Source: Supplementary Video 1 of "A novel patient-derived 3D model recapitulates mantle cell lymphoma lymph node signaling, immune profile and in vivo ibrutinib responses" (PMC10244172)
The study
The authors develop a 3D culture for mantle cell lymphoma, a B-cell cancer, using patient cells (mostly from peripheral blood) containing tumor B cells and the patient's own T cells, mixed with monocytes from healthy donors.

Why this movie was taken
It is part of the basic description of the culture, and the paper cites it for the early period after seeding. In the standard protocol, 50,000 patient cells and 12,500 monocytes are seeded per well of an ultra-low attachment 96-well plate, in 200 µl of medium with CD40L, IL-4 and BAFF. The movie has one panel, in greyscale transmitted light; the paper's still images are brightfield from a Cytation 1 imager, and this is probably the same. No fluorescent marker is shown. The patient sample and exact condition are not stated, and no drug is mentioned. No clock is printed and the interval is not given; the file has 201 frames but only about 7 distinct images. Scale bar 1000 µm.

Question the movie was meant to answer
How does the arrangement of the cells in the well change, if at all, over time after seeding?

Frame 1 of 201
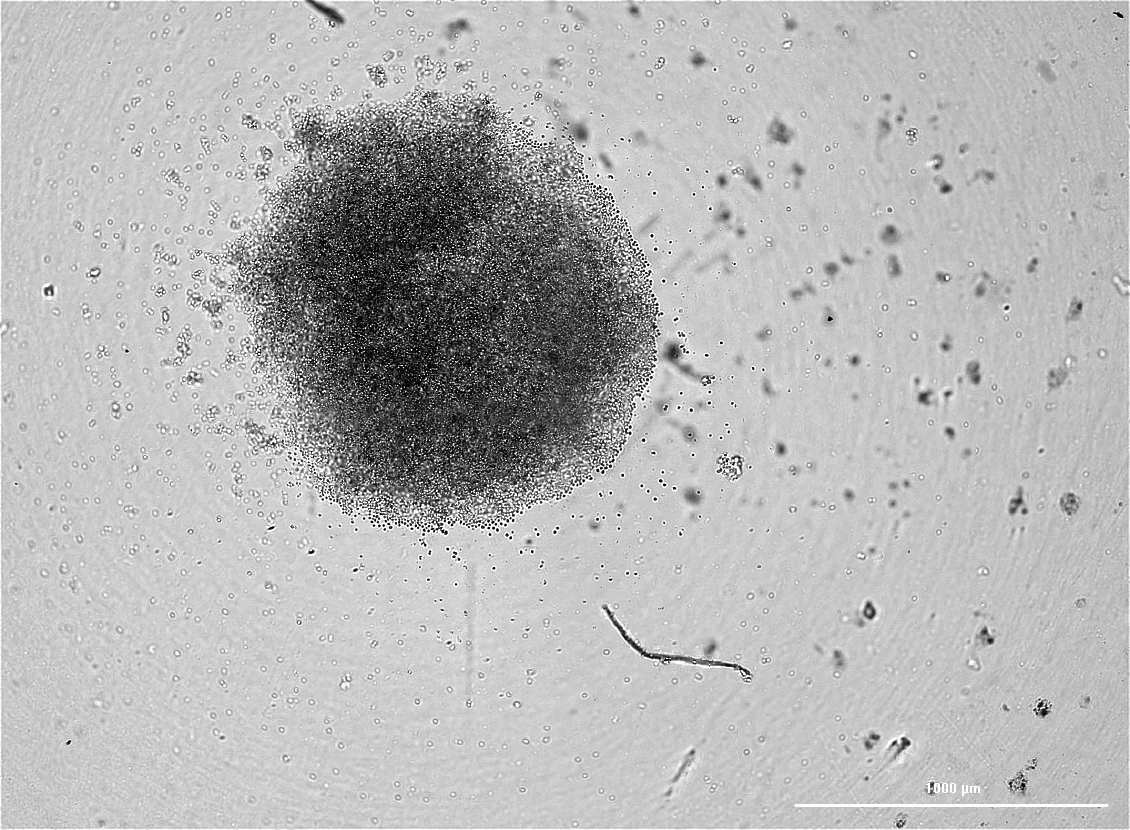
The well holds a rebuilt piece of the mantle cell lymphoma niche: malignant B cells, the patient's own T cells and healthy-donor monocytes. In lymph nodes, tumor B cells survive through contact with neighbouring cells and soluble signals. Here CD40L supplies the CD40 signal that helper T cells normally give, while IL-4 and BAFF support B-cell survival, and the monocytes can mature into macrophages that feed and bind lymphoma cells. Because the ultra-low attachment surface denies the cells a substrate, they can hold only each other. The movie asks whether these naturally free-floating blood cells actively organise after seeding.

At the start the cells have already collected into one broad mass about 1.3–1.4 mm across, but they do not yet look like a cohesive tissue. Single round cells remain distinguishable at its margin, some lie just outside, and small clumps fringe one side. If the standard 62,500 cells were seeded, a disc this wide would be only a few cell layers deep, with the darker interior marking where cells overlap most. Settling under gravity, probably helped by a curved well bottom, could explain this gathering without adhesion. Transmitted light cannot tell B cells, T cells and monocytes apart, or show which are alive.

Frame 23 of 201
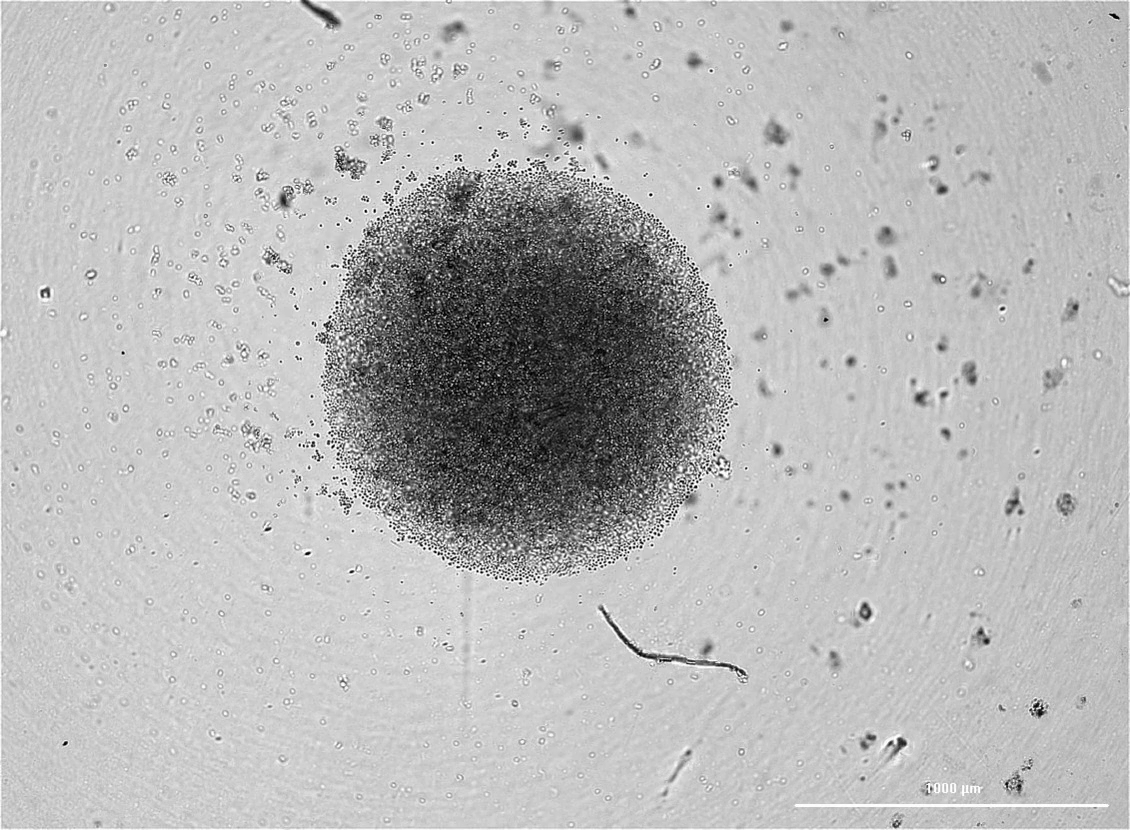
The cells are still settling into a shared pool, with little sign yet of pulling together into a tissue. The whole mass has shifted by roughly 0.3 mm while marks on the well stay put, so the cells moved relative to the plate. Their disc has become rounder and its darkest, deepest region more central, but it remains about 1.3 mm wide, so rearrangement dominates over compaction.

The likeliest cause is passive: weakly held cells slide and roll over the non-adhesive surface toward the well's lowest point, perhaps helped by fluid movement. This supports the earlier settling idea. Coordinated crawling is less likely because the cells have little to grip. Small clumps remain behind on the trailing side, while the advancing edge has reached a clump that previously lay outside it. Individual round cells still bead the margin, as expected if adhesion is weak, though some cell–cell sticking could already help the mass travel together.

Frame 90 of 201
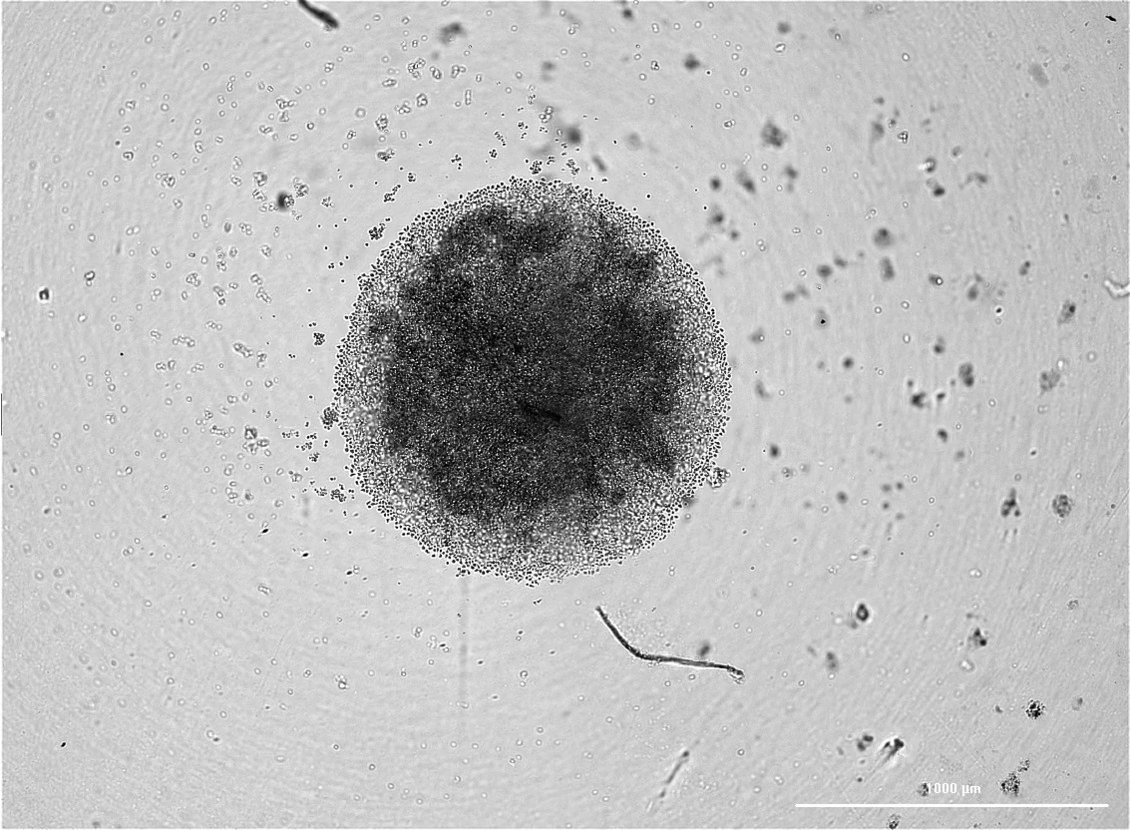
The cells are beginning to bind one another and build aggregates inside the settled disc. Dense patches appeared by frame 45 along the side that had trailed during the shift, spread through the disc by frame 68, and now merge into a ragged-edged core roughly 0.95 mm across inside a looser rim of distinguishable cells. Settling alone should leave a smooth gradient, so this growing patchiness favours local cell–cell adhesion over simple piling up. The outline narrows only slightly, to about 1.27 mm, so internal clustering outpaces whole-disc compaction.

In other work, human B cells stimulated through CD40 form tight aggregates (PMC2276032); the supplied CD40L probably acts similarly here, perhaps through the integrin LFA-1 and its ligand ICAM-1, and monocytes may add further contacts. Rim cells have also changed shape: nearly round at frame 23 (length/width about 1.25), many are now angular or tapered (about 1.45) and look somewhat larger. Fixed particles on the well kept their size and shape, so focus is not the main cause; polarised, possibly crawling lymphocytes are a reasonable guess.

Near the disc's edge, clumps that lay outside came to touch the margin and then merged or disappeared, probably gathered inward. Proliferation is an unlikely cause, since the footprint does not expand.

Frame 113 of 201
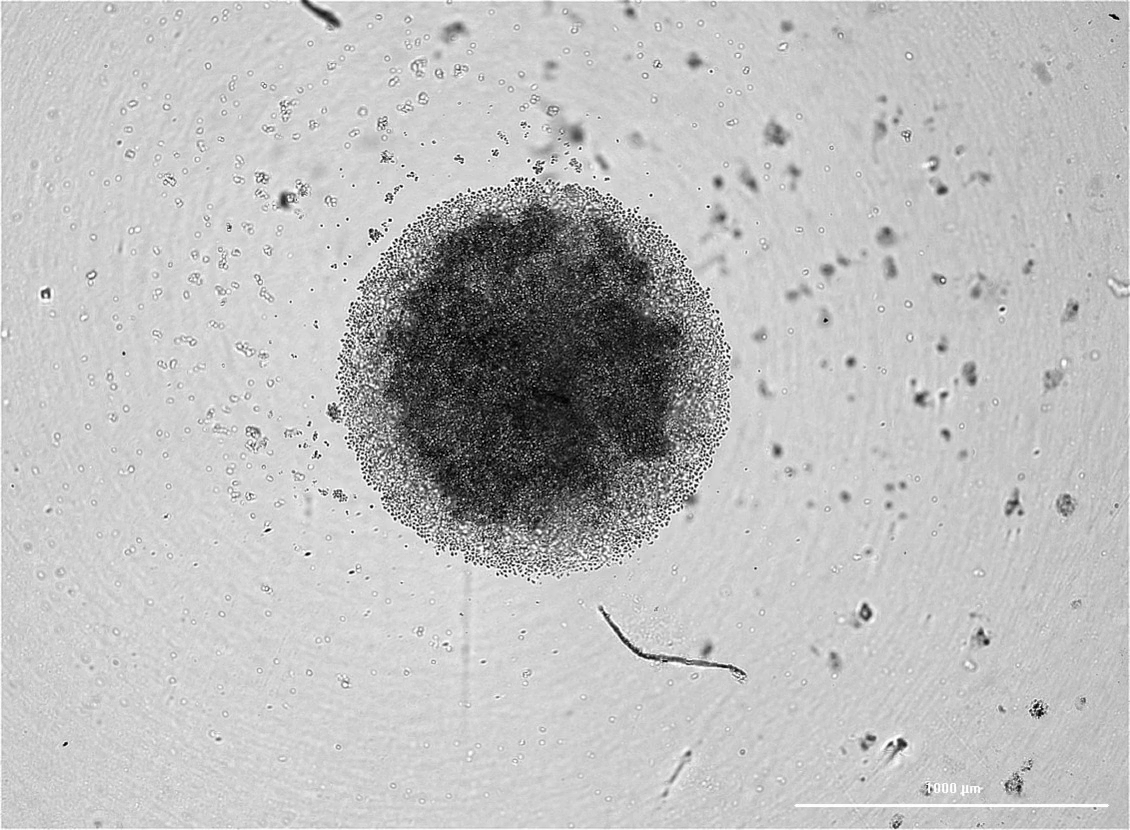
The aggregates are joining into a more continuous core. The dense patches have closed many of the pale gaps between them, and the outlying fragments on the lower side of the core have merged or dispersed. The core's border against the loose rim is sharper but still lobed, with notches between blocks that have not yet fused. Core width stays near 0.95 mm and the whole disc near 1.25 mm, so the cells are mostly strengthening and rearranging contacts rather than contracting as one body.

A fibre overlying or embedded in the core has moved about 50 µm while the disc's outline barely changed, suggesting that neighbouring cells are shifting and carrying it. A clump that touched the outer margin is no longer distinguishable there and was probably taken in, though it could have drifted away. Rim cells remain individually visible, so adhesion is still uneven: they may be less sticky, or simply have fewer neighbours in this thinner layer.

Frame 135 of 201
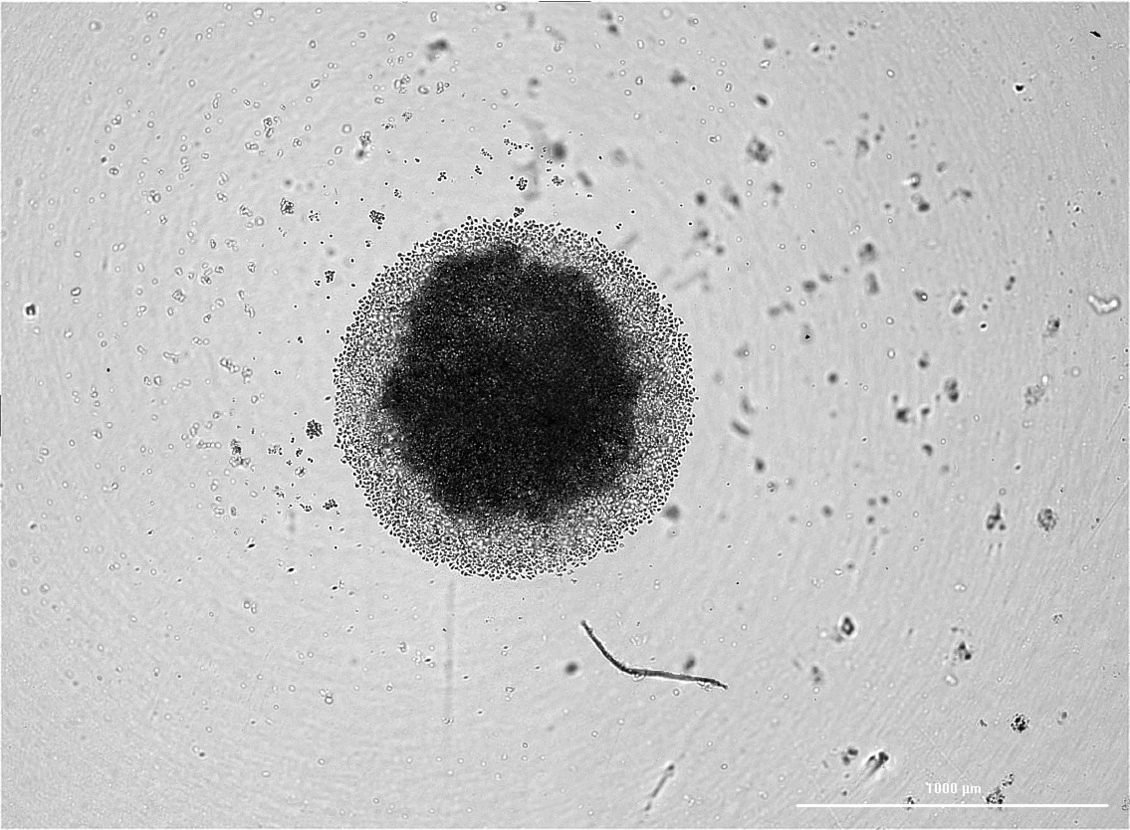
The culture has moved from local clumping to compaction of the whole mass. The outer disc has narrowed from about 1.26 to 1.16 mm and the core from about 0.95 to 0.85 mm. Measured against fixed marks on the well, every side of the disc has drawn inward, so this is contraction rather than drift. A clump that touched the margin has stayed nearly in place on the well, leaving a gap as the disc retreated from it.

The core blocks have largely fused: most pale gaps are gone, the notches are shallower and the interior is more uniformly opaque. Cells are probably packing closer and piling deeper as adhesion pulls them to maximise contacts, perhaps helped by actomyosin tension and crawling. A follicular lymphoma line in low-attachment wells likewise shrinks as its aggregate compacts (PMC8036410). Cell loss could also shrink the footprint, but would not readily explain a denser core. The well was probably handled in this interval, since a fibre outside the disc is gone and new particles have landed, so a push from fluid may have contributed.

The rim remains about 0.15 mm wide, with separate, often angular cells, so compaction has not yet recruited all the cells. Rim cells also look larger, from roughly 50 to 70 µm² each, while particles on the well did not enlarge. That fits lymphocyte activation: leukaemic B cells enlarge and cluster when helped by activated T cells (PMC9264798), though flattening could also contribute.

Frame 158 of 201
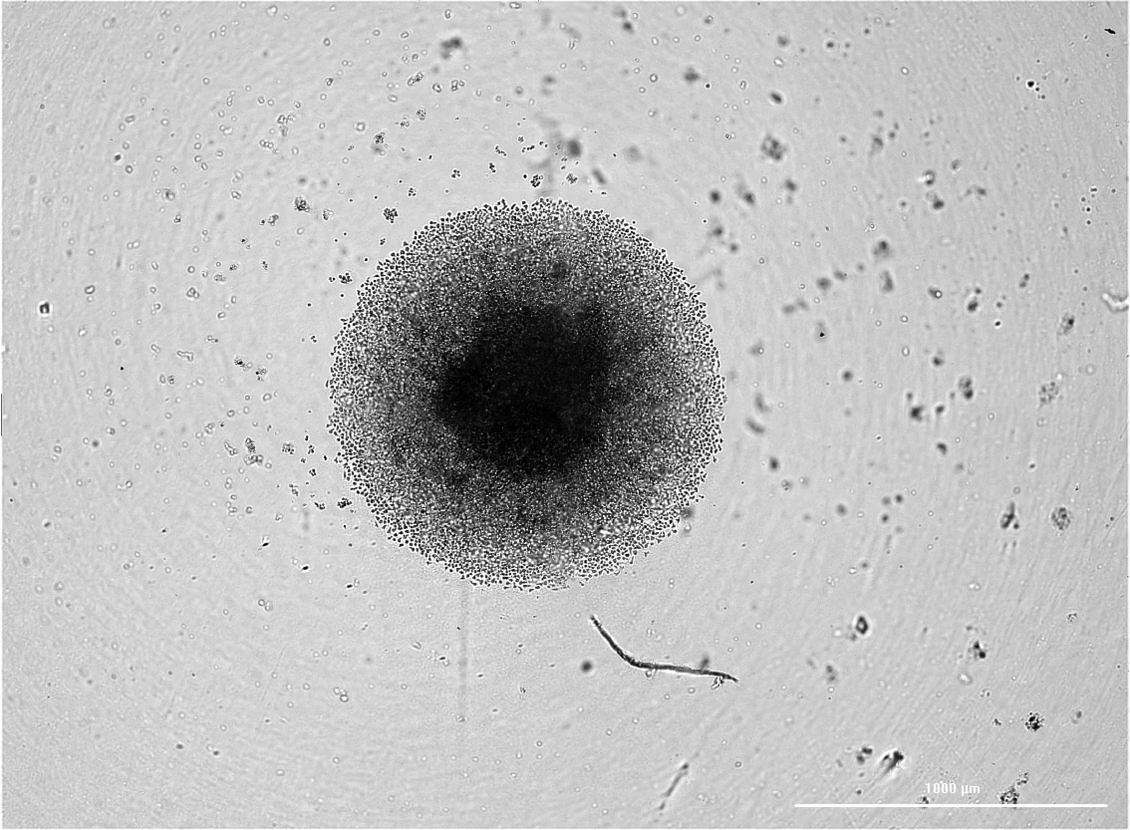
The aggregate is reorganising into two parts: a smaller, denser core and a wider, looser sheet. The core has shrunk from about 0.85 to 0.57 mm and looks more opaque, while the disc has widened from 1.16 to about 1.27 mm. Against marks on the well, every side has moved outward by roughly 35–65 µm, and clumps just beyond the margin are now touched or engulfed, so this is spreading rather than drift.

Much of the former core has thinned into an intermediate zone with scattered dark patches, probably remnants of its outer blocks. The strongest contacts may be tightening at the centre while less adherent cells slide or crawl outward; many margin cells are angular, which fits motility. Fluid disturbance could also have loosened the outer core. Proliferation might add to the spread but would not explain the smaller core.

The whole-mass compaction I described earlier was therefore not a steady, one-way process.

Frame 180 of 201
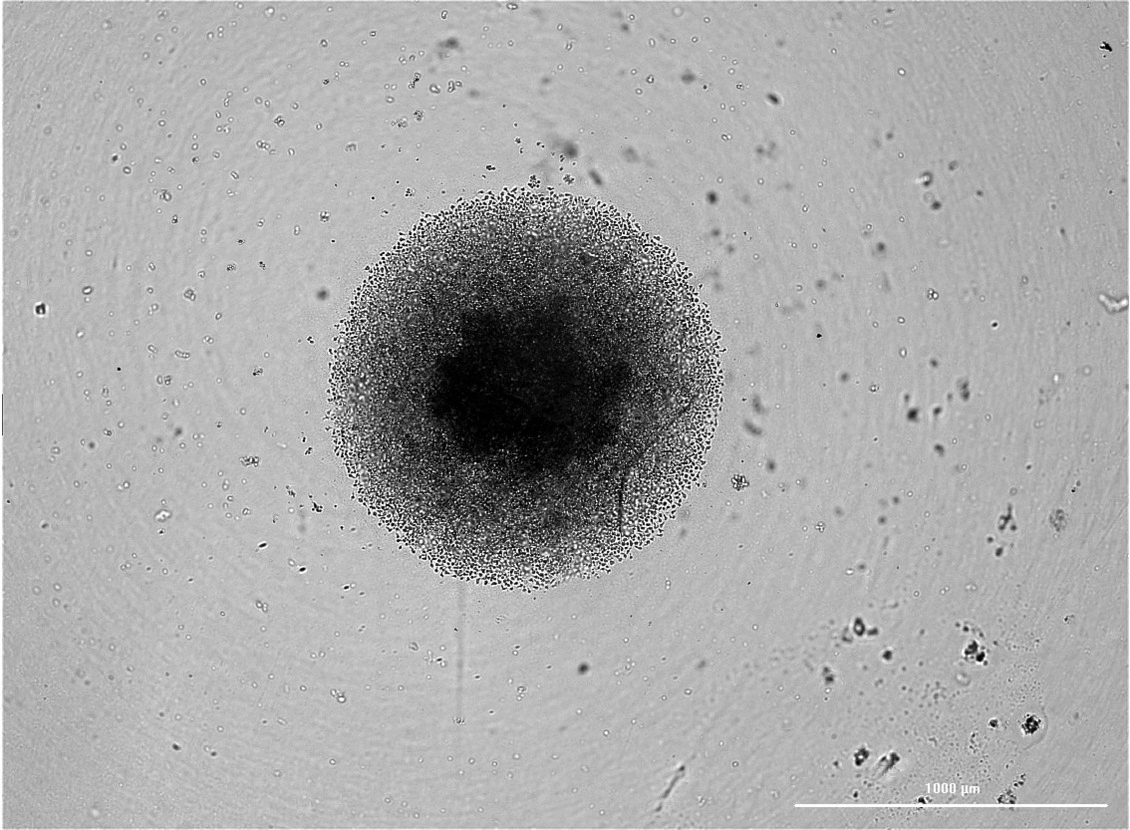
The two-part arrangement persists, but the core has stopped shrinking and is remodelling. It has become wider along one axis, from about 0.60 to 0.65 mm, and more lobed, with a new block of dense cells on one flank, while its mean diameter has grown only a few percent. This is therefore mainly a change of shape; some cells may have joined from the intermediate zone. The loose sheet has extended about 40 µm on one side, reaching clumps beyond its margin, while its overall width barely changed. Many margin cells remain angular or tapered, as crawling lymphocytes would be, and are still larger than the round cells that edged the early pool.

The medium was probably disturbed: the long fibre has left the open well, a similar one now lies across the disc, and many outlying clumps have gone or moved. Yet the disc stayed whole and in place relative to the well marks, suggesting some cohesion, although gravity also holds it there. Fluid movement could also have nudged the core into its new outline, so the remodelling cannot be credited to the cells alone.

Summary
The culture brings lymphoma B cells, patient T cells and monocytes together on a surface that offers little grip, so contacts between cells become the main way to build structure. CD40L, IL-4 and BAFF probably support survival, and CD40L may also raise adhesion. No clock is shown, so times are frame numbers.

At frame 1 the cells lay in an irregular pool about 1.3–1.4 mm wide. By frame 23 the pool had shifted and rounded, probably by passive settling. Dense patches appeared within it at frames 45–68, and by frames 90–113 had joined into a lobed core about 0.95 mm wide. At frame 135 disc and core were narrower, about 1.16 and 0.85 mm. By frame 158 the core had shrunk to about 0.57 mm and darkened, while the looser sheet had widened to about 1.26 mm. At frame 180 this arrangement persisted, with a more lobed core of nearly the same mean size. Meanwhile the rim cells changed from small and round to larger and angular.

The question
The arrangement clearly changes: a loose pool becomes a round aggregate with a dense, lobed core and a looser surrounding sheet. Frames 1 and 23 show gathering and rounding, 45–113 show patches forming and joining, and 135–180 show core condensation and remodelling. The disc does not become a uniformly compact spheroid; its final width is close to that at frame 90.

The movie answers the question clearly for the sequence of shapes in this well, but only partly overall. It gives no elapsed time, only nine distinct images and no cell identities, viability or depth. The well was probably disturbed before frame 135 and again before frame 180, so adhesion, crawling and fluid movement cannot be separated, and other patient samples may behave differently.

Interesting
1. The core condenses while the sheet widens (135–158). In leukaemic B-cell spheroids a dense core holds adherent cells and the low-density edge holds cells that detach easily (PMC10448932); cells may differ in adhesion here too, or some may only have fewer neighbours. The pattern is clear, its cause uncertain. Labelling B cells, T cells and monocytes for confocal imaging would show whether they sort; blocking LFA-1 or omitting CD40L or monocytes would test adhesion.

2. Rim cells become angular or tapered, clearly by frame 90, and larger, from about 40 µm² at frame 23 to 60–70 µm² from frame 135, while particles on the well keep their size and shape. Confidence is good for the shape change, moderate for enlargement and low for motility. Activation is a likely cause, since CD40L with IL-4 turns resting B cells into blasts (PMC3664578), but flattening could contribute. Imaging labelled cells every minute, with and without an actin inhibitor or CD40L, would test this.

3. The core's darkening could reflect tighter packing, greater depth or dying cells. Packing or depth seems likelier, with low confidence because transmitted light cannot separate them. Optical sectioning with viability and hypoxia dyes would distinguish them, and EdU would show whether division contributes.

